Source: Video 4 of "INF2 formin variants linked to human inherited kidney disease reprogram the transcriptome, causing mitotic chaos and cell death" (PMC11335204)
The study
The authors express normal or disease-linked variants of INF2, a formin that polymerises actin, in cultured kidney epithelial cells and human podocytes, and examine nuclei, division and cell fate.

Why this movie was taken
It is part of a time-lapse follow-up of cultured MDCK (dog kidney epithelial) cells expressing the variant R218Q. Two fields are shown side by side. Left is labelled MITOSIS; right is labelled SEVERE, the authors' term for a cell with multiple micronuclei. Top row: differential interference contrast (grey) with GFP-INF2 R218Q (green). Bottom row: the same fields with SiR-DNA, a far-red DNA stain (white). Arrowheads mark the cell followed in each field. 31 frames; the printed clock runs 00:00 to 15:00, probably hours:minutes (about 30 min per frame), though no unit is printed. The scale bar is printed as 250 µm, which looks too large for these cells.

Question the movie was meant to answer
What happens over time to the shape, DNA and position of the marked cell in each field?

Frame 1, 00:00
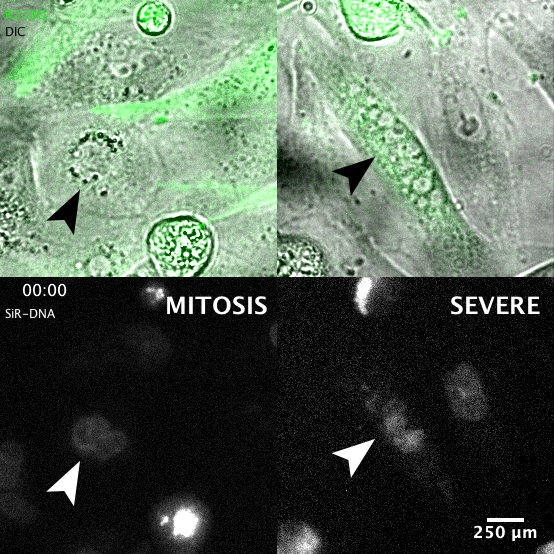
INF2 is a formin that nucleates and elongates actin filaments, and its N-terminal inhibitory domain normally restrains it. R218Q lies in that domain and weakens its grip on the C-terminal tail, leaving the formin too active (PMC4770304). In other renal cells, pathogenic INF2 fragments centrosomes, giving multipolar spindles and micronuclei (PMC11589041). Micronuclei form when chromosomes left outside the main mass are enclosed separately. The movie asks how a cell entering division, and one whose nucleus is already broken up, fare over 15 hours.

The cell marked for mitosis is still in interphase: it lies flat, with dark granules clustered around a nucleus whose SiR-DNA signal is dim, decondensed and indented into lobes. Its GFP-INF2 signal is weak beside that of its elongated neighbours, so it probably expresses little of the variant.

The severe cell is spread and spindle-shaped, with GFP-INF2 through its cytoplasm but excluded from a row of round compartments along its long axis. Its DNA forms unequal lumps on the same axis, brightest mid-cell with faint patches toward both ends, so some compartments are probably micronuclei and others may be vacuoles. An adjacent cell with little GFP keeps one smooth oval nucleus. The fragmentation predates filming, so its origin is unseen; a failed division is plausible. Rounded neighbours with intensely compact DNA could be mitotic or dying; a single frame cannot distinguish these.

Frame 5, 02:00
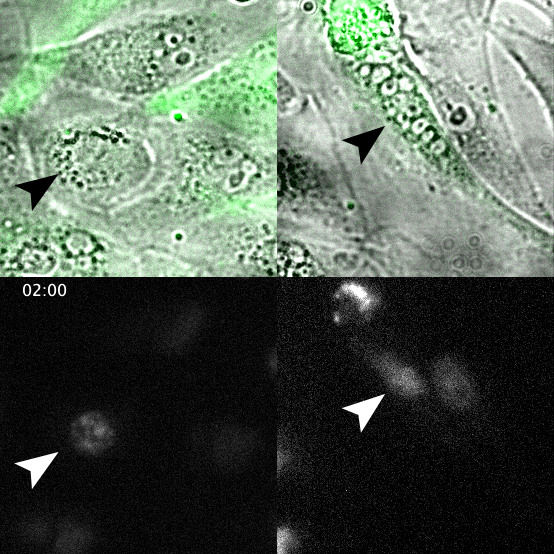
The cell marked for mitosis is leaving interphase. Its lobed nucleus first swells out into a smooth oval by about 01:00, then between 01:30 and 02:00 the chromatin gathers into bright clumps within a smaller, rounder area. This is probably late prophase, when condensin compacts the chromosomes. The nuclear outline fades in DIC, so the envelope may already be opening. A curved edge now draws in around the cell, consistent with adhesions loosening and cortical actomyosin beginning to round it up.

The severe cell does not enter division. Its body narrows and probably thickens, so the round compartments present from the start stand out sharply in DIC without clearly increasing in number. Over the same two hours its DNA lumps blur into one elongated mass. The DNA therefore probably lies outside the plane of focus, so it can show neither that the lumps have fused nor which compartments contain DNA. Micronuclei and vacuoles both remain possible; both would exclude GFP-INF2.

The large rounded cell near the mitotic one kept compact DNA without segregating for 90 minutes, then left the field, which favours death or arrest over normal mitosis.

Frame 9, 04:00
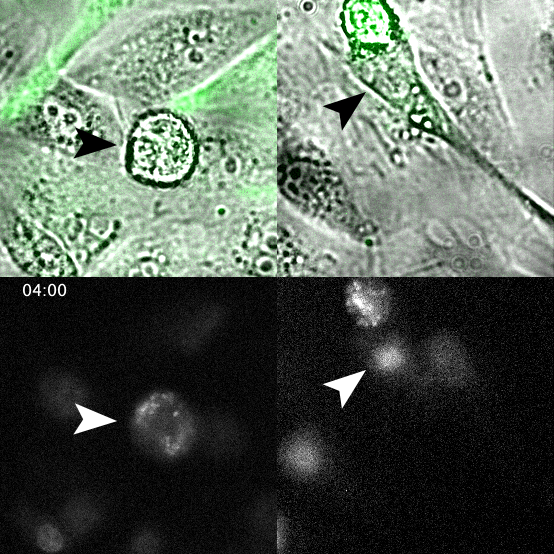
The cell marked for mitosis has entered M phase but seems unable to align its chromosomes. It rounds up completely by 02:30 and stays round, so cortical actomyosin can still drive rounding. In no frame does its condensed DNA gather into a metaphase plate. It scatters as clumps around a dimmer centre, and by 04:00 lies mainly in two facing, ragged arcs. A wild-type-INF2 MDCK cell filmed in the same study passes from prometaphase to anaphase in about 24 minutes, and this cell has had 90. With no furrow, and a ring since about 03:00, this looks more like stalled prometaphase than anaphase. The spindle checkpoint is probably holding it there; a faulty or multipolar spindle, known from other renal cells with pathogenic INF2 (PMC11589041), could be the cause, but microtubules are unlabelled. A plate turned toward us could mimic a ring, though less easily this irregular scatter.

The severe cell begins to contract by 04:00. Its body crumples beside the rounded neighbour, fine retraction lines appear along its flank and its opposite end thins into a long, dark process. Its large compartments, clear until 03:30, are mostly lost from view; they may have emptied, or the thickening body may hide them, so this does not decide between vacuoles and micronuclei. Its DNA shortens into one compact patch; compaction, clustering or an end-on view remain possible.

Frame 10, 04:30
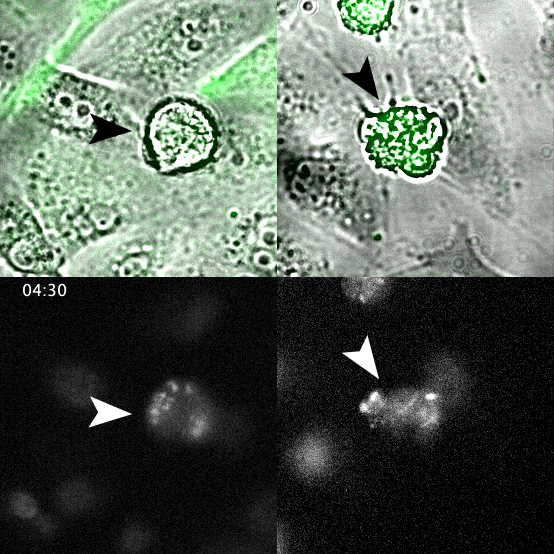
The severe cell has probably begun to die. Within one 30-minute interval it pulls in its long process, draws away from the rounded neighbour and contracts into a knobbly, lobed mass, leaving thin strands, probably retraction fibres. Its SiR-DNA signal changes from one blurred patch to small, very bright clumps at opposite ends with dimmer material between. This suggests that the earlier patch was clustered or out-of-focus fragments, not one fused nucleus. In other cells, caspases cleave ROCK1, driving actomyosin contraction and blebbing while chromatin collapses; that would fit here, but caspases are unlabelled. A defective mitotic entry is possible, though the ragged outline and uneven clumps favour apoptosis. GFP-INF2 brightens, probably because the contracted cell is thicker.

The cell marked for mitosis stays round and unfurrowed. Its chromosomes remain in scattered dots facing a denser cluster, and the two groups are hardly farther apart, which strengthens the case for stalled prometaphase over anaphase.

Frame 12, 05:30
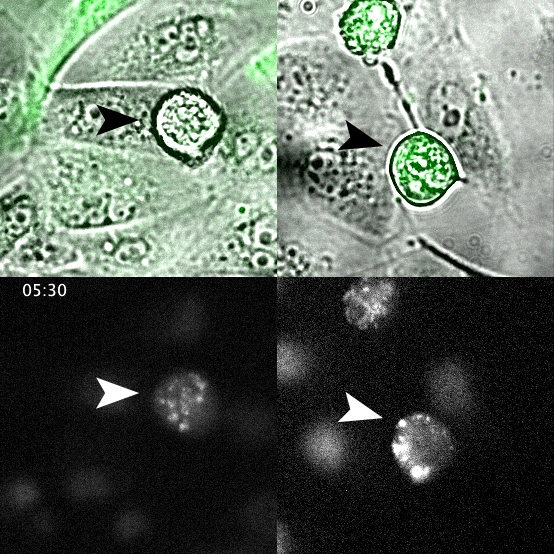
The severe cell has changed from violent blebbing to a smooth, tense sphere, so its cortex can still contract and its membrane is probably still sealed. At 05:00 it tightens into a teardrop with swollen blebs, one holding very bright DNA. By 05:30 no separate bleb remains, probably because it was pulled back in, and GFP-INF2 stays as bright as before, which argues against lysis. Its SiR-DNA signal now forms bright, uneven clumps along one edge, consistent with chromatin collapsing in apoptosis. The smooth rounding makes abnormal mitosis harder to exclude than I suggested earlier. A beaded strand joins it to the rounded neighbour, against which it lay until 04:00; this is probably a membrane tether drawn out as it retracted.

The cell marked for mitosis stays unfurrowed about three hours after rounding, but its outline is pulled into two corners at 05:00 and carries a small ragged bulge at 05:30. Some attachment probably remains there, or the cortex is weakening. Its two DNA groups first become dots in one loose band, then by 05:30 spread across the cell, which argues strongly against anaphase. The spindle is probably failing to hold the chromosomes together, although cell rotation or early death could also rearrange them.

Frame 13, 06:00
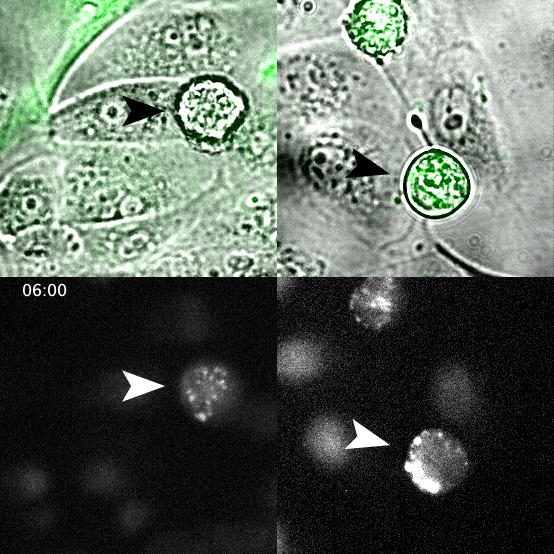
The severe cell completes its rounding, and its chromatin seems to be collapsing further. The last point on its side is pulled in, leaving an almost perfect sphere, so contractile or osmotic tension is now even over the cortex. The separate SiR-DNA clumps along one edge merge into a brighter, nearly continuous crescent, while a few small dots stay apart. Chromatin packed to one side fits apoptosis better than a spindle trying to align chromosomes, but death is still not proven: GFP-INF2 is retained and the cell does not fragment. As the cell shifts away from the rounded neighbour, the strand between them stretches, thins and gathers into one main swelling. Tensed membrane tethers often bead this way, which supports that reading.

The cell marked for mitosis remains round and unfurrowed, about three and a half hours after rounding. It moves sideways with its DNA dots in a broadly similar scatter, suggesting weak anchorage and continued failure to align chromosomes. Its slightly ragged margin could be mild blebbing.

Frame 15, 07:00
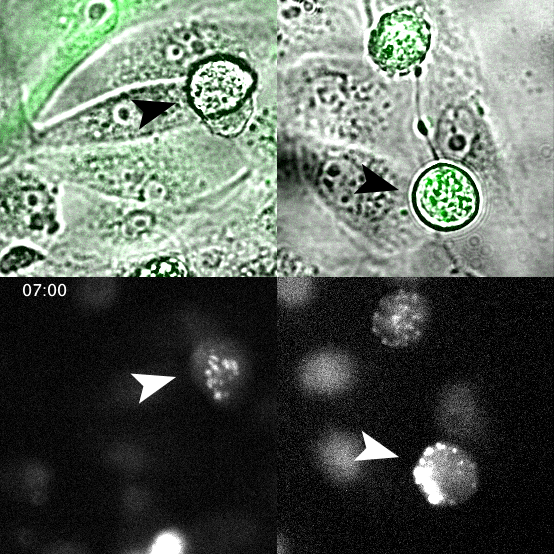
The cell marked for mitosis still has not divided, but its chromosomes are being regathered. At 06:30 the scattered SiR-DNA dots begin to collect on one side, and by 07:00 they form a tighter cluster of fewer, brighter clumps, with no plate and no separating sets. The spindle may have partly recaptured them. Chromosomes also clump as cells slip out of mitosis, and early apoptotic condensation could look similar. A thin-walled, smooth lobe grows from one side of the body, probably where cortical actomyosin has weakened and pressure pushes the membrane out. A large bleb fits best, though early respreading is possible; there is no furrow, so it is not a daughter cell.

The severe cell holds its sealed, tense sphere, and its chromatin crescent persists with small dots along the rim. This stable, one-sided collapse still favours death over chromosome alignment, but without fragmentation or lysis. Its rounded neighbour, still tethered to it, loses its bright central DNA bar to scattered specks, so that cell's chromatin is rearranging too.

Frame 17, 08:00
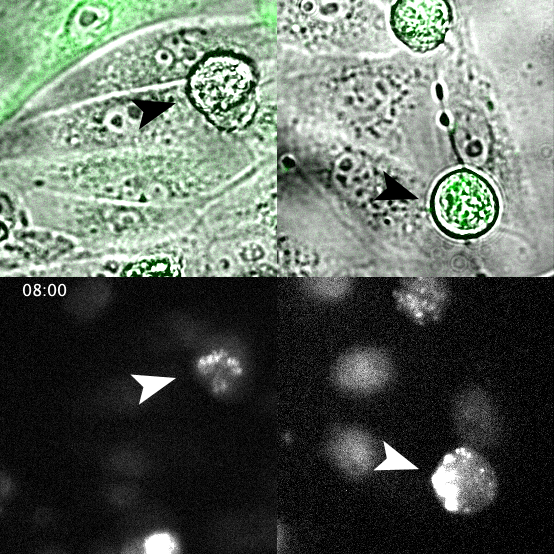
The cell marked for mitosis is still held in a rounded, undivided state about five and a half hours after rounding. Its DNA does not keep gathering: the 07:00 cluster becomes a few clumps at 07:30, then by 08:00 an arc on the side away from the lobe, with a dimmer patch nearer it. My suggestion that the spindle had recaptured chromosomes is therefore weakened. The lobe has now lasted at least an hour and a half, with granular cytoplasm inside it, whereas ordinary blebs in other cells retract within minutes. The cortex has probably failed to pull it back, or the cell is beginning to respread while slipping out of mitosis; no nucleus has re-formed to settle this.

The severe cell remains a rounded, GFP-positive sphere with its chromatin crescent in place, so its collapse has largely plateaued. Its rounded neighbour moves away, and the strand's two beads draw together while its link to the neighbour can no longer be seen. The tether has probably broken and recoiled, although a very thin thread could remain.

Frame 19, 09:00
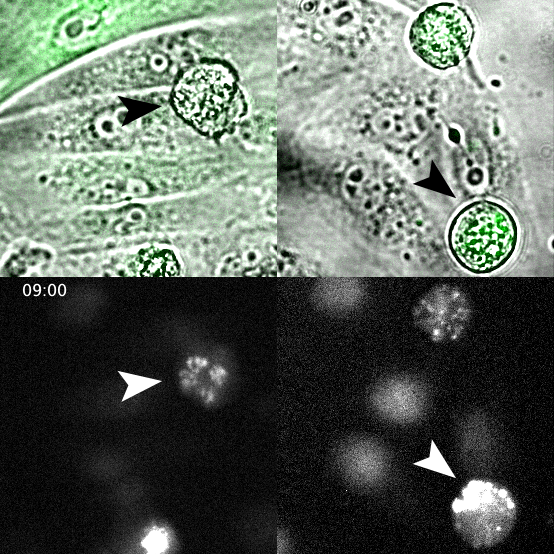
The cell marked for mitosis is still undivided about six and a half hours after rounding, and its chromosomes keep rearranging without resolving. The arc and dim patch break into several clumps around a DNA-poor centre by 09:00, with neither a plate nor two separating sets. A multipolar spindle could hold clumps this way, but so could slippage or early death. The cell's border with the lobe becomes harder to trace and its margin grows ragged, so the cortex is probably losing its even tension. No flat cell or nucleus has re-formed to support mitotic exit.

The severe cell stays sealed and spherical, but its chromatin crescent swings from one flank round to the side facing the strand. The whole sphere has probably rolled, being barely anchored, rather than moved its chromatin internally. The strand's beads merge into one, while the rounded neighbour carries its own bead-tipped stump, supporting a broken tether. That neighbour's DNA is now specks spread throughout its sphere, whereas nearby flat cells with little GFP-INF2 keep smooth nuclei.

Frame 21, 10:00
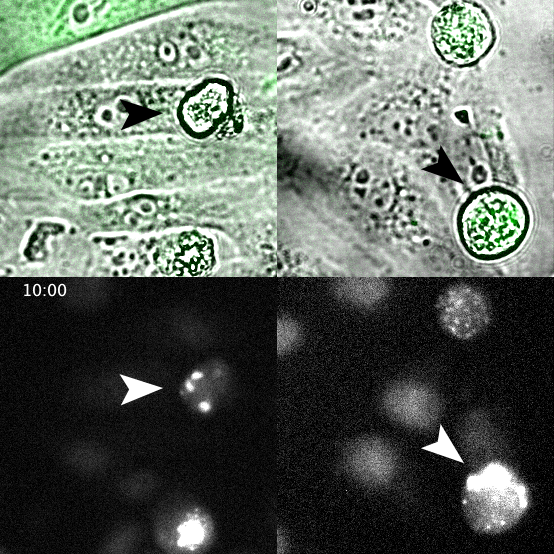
The cell marked for mitosis now appears to be dying without having divided, about seven and a half hours after rounding. By 09:30 its body has shrunk and its chromosomes are merging into fewer, brighter clumps. By 10:00 these are three small, intense masses along one side, with only dim SiR-DNA signal elsewhere. The side lobe crumples into a dark, granular knot, while the main body tightens behind a thick refractile edge. Shrinkage together with chromatin collapse suggests apoptosis during mitotic arrest. In other cells, prolonged arrest depletes the survival protein MCL1 and lets caspases activate, though neither is labelled here. I earlier allowed for respreading through slippage; the collapsing lobe now makes that unlikely.

The severe cell remains a sealed, GFP-retaining sphere, its chromatin clumps merging into a more continuous cap, so its collapse is nearly static. Its rounded neighbour draws in its broken stump, and its DNA specks become finer and dimmer, perhaps through further chromatin breakdown, although defocus could contribute.

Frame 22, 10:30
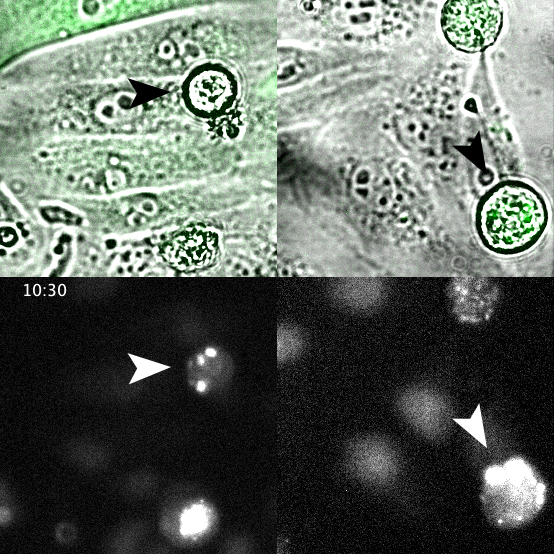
The cell marked for mitosis keeps contracting, which strengthens the case for death during arrest. Its main body tightens from an uneven shape into a small, thick-edged sphere and shifts away from the granular knot, which loosens into a cluster of vesicle-like pieces still touching it. The old lobe is breaking up into vesicles, but it remains attached, so it has not been shed as apoptotic bodies. Its chromatin stays as three intense masses along one side, so the collapse seen by 10:00 has persisted and no nucleus is re-forming.

The severe cell remains a rounded, GFP-positive sphere, but its chromatin cap resolves into two smooth, rounded lobes plus smaller rim masses. This suggests continued balling-up of condensed chromatin, although slight rolling could expose the lobes.

Its rounded neighbour's DNA specks become brighter and coarser, especially along the rim facing the severe cell, so the dimming at 10:00 was more likely defocus than breakdown. Fine lines now converge on this neighbour; they may be the edges of a flat cell tapering between the two spheres rather than a surviving tether.

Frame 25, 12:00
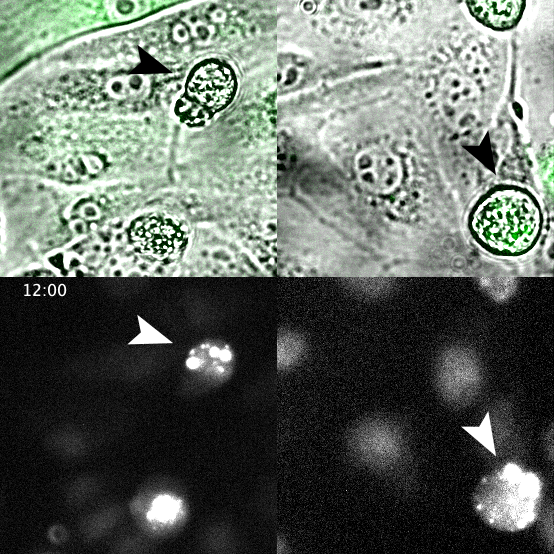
The cell marked for mitosis moves further into apoptotic nuclear collapse. By 11:00 its chromatin has balled into smooth, intense spheres with smaller dots along the rim, and by 12:00 these are larger and brighter. Round, separate globules fit DNA being packed by late-stage apoptotic condensation better than chromosomes held on any spindle. Its total SiR-DNA signal also rises by more than half from 10:30, while another compact, rounded cell in the field stays constant. Packing alone adds no DNA, so the dying cell is probably taking up or retaining more dye, though a shift toward focus could contribute. The granular knot does not detach: it tightens into a vesicle-filled lobe still joined to the body. Lobe and chromatin swing round in the same direction, so the whole corpse is probably rolling with little anchorage. By 12:00 the body is more oval and its thick edge has thinned, perhaps an early loss of cortical tension.

The severe cell stays spherical and GFP-positive. Its chromatin cap stays one-sided until 11:30, then turns toward one flank, probably another roll. It slides over the nucleus of the flat cell beside it, hiding that cell's prominent nucleolus, while the bead left from the broken strand persists on the line between the two spheres. Flat neighbours keep smooth, dim nuclei, so the collapse remains confined to individual cells.

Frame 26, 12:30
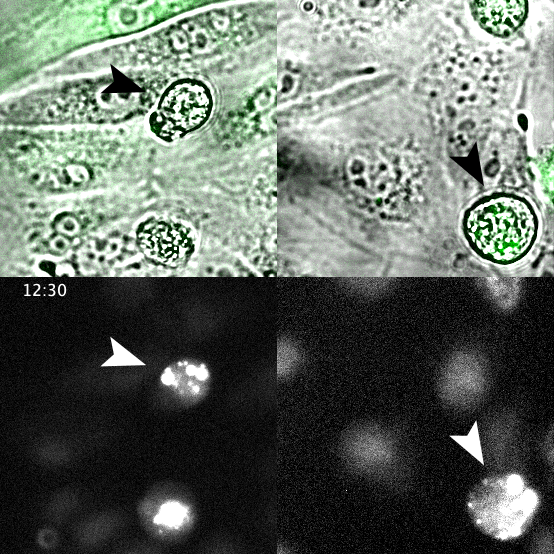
The cell marked for mitosis has reached a plateau in the arrangement of its collapsed chromatin. Its globules keep nearly the same sizes and positions, and the corpse has not rolled this time, although its SiR-DNA signal still creeps up. Instead it is displaced as a unit, with its vesicle-filled lobe still attached. The flat cells beside it shift in roughly the same direction, and one now has a sharp edge reaching the lobe, so moving neighbours are probably carrying or pushing the corpse. Its rim stays well defined, so the thinning I read at 12:00 as lost tension has not progressed.

The severe cell also remains a rounded, GFP-positive sphere with its chromatin cap on the same flank. The fine line running up to its rounded neighbour has moved aside, which supports the edge of a flat, motile cell over a surviving tether. That neighbour's SiR-DNA signal looks elongated and its rim thinner, but it is partly cut off by the field edge, so tilting is enough to explain this.

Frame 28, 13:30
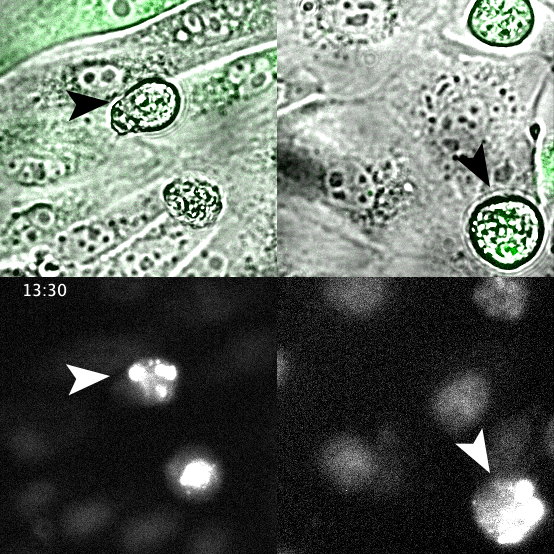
The corpse of the cell marked for mitosis is being carried by its living neighbours while the layout of its chromatin hardly changes. It travels about half its own width without reorienting its globules, so it slides rather than rolls. Nearby flat cells shift the same way, whereas another rounded cell with compact DNA moves in the opposite direction, toward it; this suggests that flat cells are streaming past one another and dragging loosely held bodies. Two adjacent globules now look joined, perhaps by slow coalescence or overlap. SiR-DNA signal in the corpse climbs by about a fifth in the hour, probably through continued dye uptake. The attached lobe loses its dark, crumpled look and becomes paler and thin-walled, probably through swelling of its vesicles, although focus could contribute.

The severe cell remains a sphere with its chromatin cap on the same flank and somewhat more continuous. It is still GFP-positive, but roughly half as bright as at 06:00, a larger drop than the wider field shows, so bleaching plus slow loss or breakdown of GFP-INF2 is likely. Its rounded neighbour, coming further into view, has a smooth, thick rim and mottled DNA. Neither cell shows an abrupt rupture.

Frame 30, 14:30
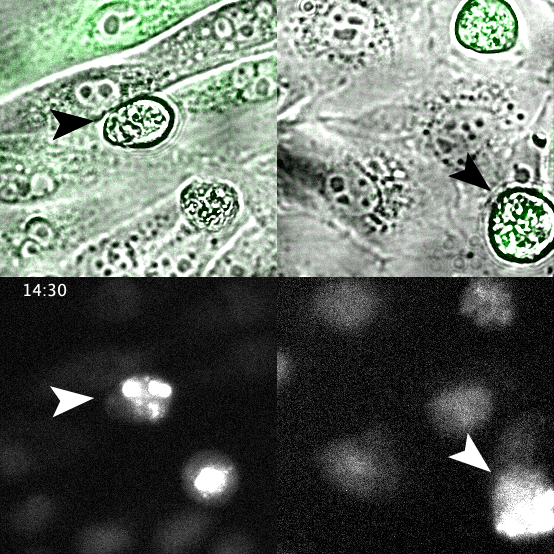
The corpse of the cell marked for mitosis seems to be rounding back into one body. Its side lobe loses its neck by 14:00, and by 14:30 a single smooth margin encloses both parts. The membranes were probably never pinched apart, so surface tension or swelling could draw the lobe in, although overlap could hide a remaining boundary. This weakens any reading of the lobe as an apoptotic body. The two largest chromatin globules persist while the third becomes patchier, perhaps through slow breakdown or a slight tilt. No nucleus re-forms. The corpse shifts with the flat cell touching it while the other rounded cell slides the opposite way, supporting passive transport by streaming neighbours.

The severe cell drifts toward the field edge, still an intact, GFP-retaining sphere. Its chromatin cap stays on one side, but its far edge is now cut off. Its rounded neighbour moves the other way with its DNA still in mottled patches, so the two former tether partners are carried independently.

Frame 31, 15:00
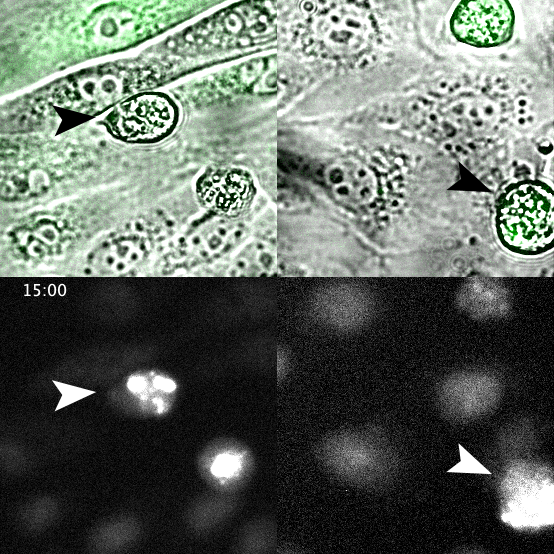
By the end of filming, both marked cells have stalled in a corpse-like state: condensed chromatin, no division and no rebuilt nucleus. In the cell marked for mitosis, the two large chromatin globules and the patchier third barely change, so the slow breakdown I suggested has not visibly advanced, and its rising SiR-DNA signal has levelled off. Its smooth outline of 14:30 draws out into a point on the former lobe's side, where a flat neighbour's bright edge runs alongside. That edge is probably pulling on or pressing against the corpse, though it may only overlap it. The other rounded cell now moves in the same general direction as the corpse but farther, so their opposite drift was not sustained.

The severe cell remains a sphere with one-sided chromatin and a dimmed but persistent GFP-INF2 signal. That argues against sudden rupture without proving a sealed membrane or viability, since some INF2 is held on internal membranes in other cells. Both bodies have loosened from the substrate enough to roll or be carried, although neither has floated away. Prolonged failed mitosis followed by death best explains the first cell; the second probably dies without a visible division. Two cells without a control cannot show that R218Q caused either fate.

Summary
INF2 is an actin-polymerising formin; R218Q weakens its self-inhibition (PMC4770304). Division needs actomyosin to round the cell and a spindle to align and separate chromosomes. The cell marked for mitosis condenses its chromatin by 02:00 and rounds by 02:30, so its cortex works. Its chromosomes then stay scattered for about seven hours, without a plate, furrow or separating sets: probably spindle-checkpoint arrest. A wild-type-INF2 MDCK cell from the same study goes from prometaphase to anaphase in about 24 minutes. From 09:30 the cell shrinks and its chromatin collapses, forming smooth globules by 12:00 that persist to 15:00, while its SiR-DNA signal more than doubles after 10:00, probably by dye uptake. It probably dies in mitosis.

The severe cell starts spread, with its DNA in unequal lumps and a row of round, GFP-free compartments that are probably partly micronuclei. It crumples by 04:00 and blebs at 04:30. It is nearly spherical by 05:30, its chromatin packed along one edge; its GFP-INF2 persists to 15:00 but dims by about half. It probably dies without dividing, although abnormal mitosis is not excluded. Streaming flat neighbours, with smooth nuclei, probably carry both loosened bodies.

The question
The movie answers this clearly for visible shape, DNA and position, but only partly for fate. The mitosis cell goes from flat with one lobed nucleus (00:00) to round with scattered chromosomes (02:30–09:00), then to a shrunken body with bright globules (10:00–15:00); it shifts repeatedly but never divides. The severe cell goes from spindle-shaped with fragmented DNA (00:00) to a sphere with one-sided chromatin (05:30–15:00), moving away from its rounded neighbour and ending partly outside the field. Death is inferred, without a caspase or viability marker. In other renal cells, pathogenic INF2 fragments centrosomes, producing multipolar spindles, blocked mitosis, micronuclei, death and detachment (PMC11589041), which fits both cells. Two cells without matched controls still cannot attribute either fate to R218Q.

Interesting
The mitosis cell shows little GFP-INF2 before rounding, yet never aligns its chromosomes. Low variant levels may suffice, or imaging stress may contribute. In human cell lines SiR-DNA with light spares alignment but causes anaphase bridges (PMC10509460), so dye alone explains this arrest poorly. Confidence in the weak signal is moderate, in the cause low. Test: relate GFP level to mitotic duration with wild-type and untransfected controls, label microtubules, and vary dye and light.

A beaded strand links the severe cell to a rounded neighbour that also has fragmented DNA; it appears broken by 08:00. The cells touched until 04:00, so a retraction tether is likelier than incomplete abscission between sisters. The strand is clear; kinship is speculative. Test: film from the preceding division with midbody and membrane markers.

Round compartments line the severe cell from the first frame and mostly vanish from view as it crumples at 04:00. Weak DNA signal over some suggests micronuclei; others could be swollen endosomes. Confidence in either identity is low, because DNA and DIC focus differ. Test: a nuclear-envelope or ER marker with confocal SiR-DNA, dextran uptake and LAMP1.

